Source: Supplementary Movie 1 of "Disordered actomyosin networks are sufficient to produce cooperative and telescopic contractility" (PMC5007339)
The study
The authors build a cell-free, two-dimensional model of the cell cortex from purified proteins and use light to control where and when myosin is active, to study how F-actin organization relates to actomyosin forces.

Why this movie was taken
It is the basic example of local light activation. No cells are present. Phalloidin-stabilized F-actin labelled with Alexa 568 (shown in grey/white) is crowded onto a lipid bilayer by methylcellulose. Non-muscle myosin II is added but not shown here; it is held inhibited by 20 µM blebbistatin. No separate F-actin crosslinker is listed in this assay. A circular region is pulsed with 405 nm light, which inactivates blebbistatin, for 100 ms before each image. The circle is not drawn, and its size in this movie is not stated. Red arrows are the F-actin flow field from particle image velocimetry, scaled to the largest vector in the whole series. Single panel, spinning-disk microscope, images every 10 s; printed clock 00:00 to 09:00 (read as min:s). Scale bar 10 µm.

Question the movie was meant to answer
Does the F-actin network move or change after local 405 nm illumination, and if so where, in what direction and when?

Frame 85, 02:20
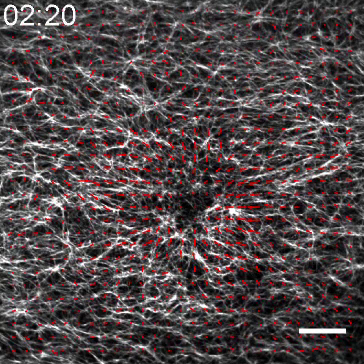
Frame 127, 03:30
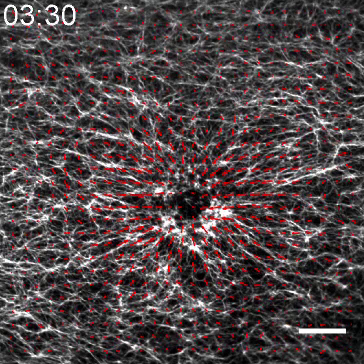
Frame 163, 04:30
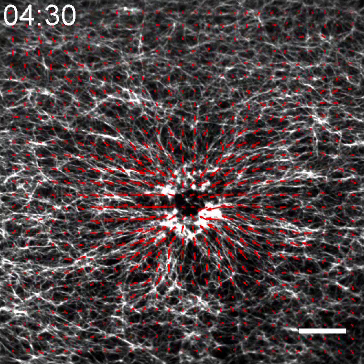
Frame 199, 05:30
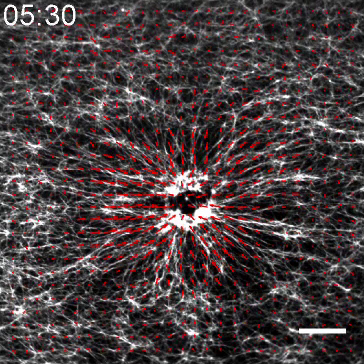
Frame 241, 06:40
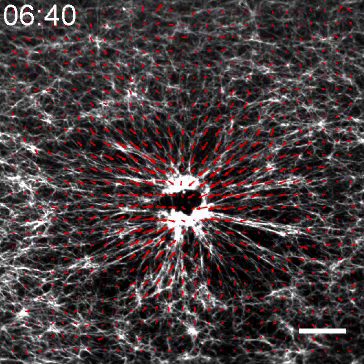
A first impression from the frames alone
Contraction piles actin into a rim and leaves a persistent, smooth-edged actin-poor hole. Seen: the innermost patch dims from about 02:00-02:20 while the wider converging region does not. Actin then accumulates around it. The two arcs stop closing at about 5 µm near 06:40, draw slightly apart by 07:50, and the hole is still open at 09:00. Expected: inflow from all sides should be densest where it converges. Inference: the middle was probably broken or drawn into surrounding clumps early, and radial strands then held the space open by pulling outward as strongly as the arcs pull inward. Alternatives are 405 nm-driven damage (blebbistatin is known to be phototoxic in blue light), loss of motors from the centre, or actin leaving the focal plane. The notes report that a companion movie's medium circle ended in a solid clump, so a hole is not the necessary outcome.

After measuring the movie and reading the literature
Light-contracted actin leaves a hole at its centre
In 2 of 4 filmed light-activated circles of purified actin and myosin, actin flowing inward ended as a rim around one or more lasting dark holes and not as a solid clump; why is not settled.

What cannot be tested comes first. There is no myosin image, z-stack, raw data, no-myosin light control or strand cut for this circle, so the hole is seen and its cause is not.

The hole is real. Actin brightness at the convergence point falls from 53 to 16 in 180 s while the far field holds, and a rim 3-5 µm away more than doubles by 300 s. The bright arcs close to 3.6 µm at 380 s, then part to 5.5 µm by 540 s, and the edge smooths. Dimming begins about a minute earlier than the first reader said. Arrow-free published images show it.

It is not obligatory. Of four filmed circles, two keep holes: this one, and the large circle of Movie 2, where holes open off-centre between foci. The medium circle ends as a clump and the small one has no hole. Supplementary Figure 10 ends with actin highest at the centre, and the simulation forms a filled aster.

My best reading, about 45%, is that actin signal is lost in place near a weakly contracting and initially sparse centre. Inward speed 2-4 µm from the hole is near zero from 60 to 180 s. Actin carried by the measured flow should give 57 brightness units in the central 3 µm at 180 s; 26 are seen. Seven of eight other discs in the contracting zone also fall short by more than any of seven outside. Filaments fade to haze.

Several results speak against it. The authors' profile at 50 and 100 s is close to even contraction and shows a central deficit only at 200 s; a supplementary caption also states uniform contraction. The budget misses by up to 41% outside the lit zone, and the shortfall at the centre's 5 µm disc is matched elsewhere inside. Central inflow resumes by 220 s without closing the hole. The sparse-start idea failed to show clearly in the large circle.

Tearing into neighbouring clumps, finer than I can measure, is therefore a close rival. Light damage alone is unlikely because other lit circles brighten at the centre. Strand tension is a plausible reason for persistence, since the arcs part late, but the published recoil is from another circle.

The paper pictures holes and does not discuss them in the text read. Supplementary Figures 2, 11 and 12 were not opened as images. Internal rupture in light-activated actomyosin gels is already reported (PMC5067607). What remains new is small: a lasting, smooth hole at the convergence point in one filmed circle. Scoring hole against clump over starting density and light dose, with a no-myosin control, would decide its worth.

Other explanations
1. Tearing at a sparse patch with material drawn into neighbouring foci (about 0.3; may act together with the best reading). For: sparse start; in the large circle dark patches open between foci; ruptures known in such gels. Against: coarse outward motion near the centre (up to 0.0026 µm/s) is below the roughly 0.005 needed (my estimate). Sliding below my ~4 µm window would be missed. In the large circle the starting-density test was unstable (43rd, 83rd percentile), so the sparse-seed idea has 1 case and no confirmation.
2. 405 nm bleaching or photodamage (as sole cause about 0.1; could be part of the loss). For: deficit mainly inside the zone; authors label a photobleached myosin region. Against: Supp. Fig. 10 lit circle ends with actin about ninefold brighter at its centre; the medium circle clumps. The no-myosin control is absent.
3. Actin leaving the focal plane (about 0.1). For: haze and clump release in Supp. Fig. 6. Against: sharp hole edge, no haze in the hole. No z-stack.
4. Loss of motors from the centre: cannot tell (about 0.05); no myosin channel here.
5. Arrows, saturation, clipping, repeated frames as cause of the hole: rejected. Rim is clipped white, so rim mass is underestimated.

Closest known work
PMC5007339 (source, opened): same data; hole pictured, not described or explained.
PMC5067607, Boundaries steer the contraction of active gels (passages opened), nearest outside paper: light-inactivated blebbistatin in actin-myosin II gels; with capping protein, clusters form, connectivity falls and motors generate many concurrent ruptures inside the activated area. Same: internal rupture and clumping. Differs: gel imaged by z-stacks, 488 nm, shortened filaments, no single lasting central hole in the passages read. Left as new: only a persistent, smooth-edged hole at the convergence point of a membrane-bound sheet, seen centrally in 1 filmed circle.
PMC10043271 (passages opened): actin piles up at the edge of an opening pore in a rupturing liposome. Differs: membrane rupture, no local activation.
PMC4886532 (search abstract only): blebbistatin is blue-light sensitive and phototoxic.

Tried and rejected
Arrow overlay, global bleaching and display change as cause of the dark patch: rejected to 300 s; far field falls by about 15% later. Emptying by coarse outward flow: too slow, but fine-scale sliding not excluded. Initial sparseness as a general rule: not supported in Movie 2 (43rd and 83rd percentile). Clean mass balance: not achieved; controls 0.91-1.41. My first version leaned on the published profile as support for a still centre; read against even contraction it supports this only at 200 s, so I lowered the probability. Gap values before 160 s are texture, not arcs, and are unused.

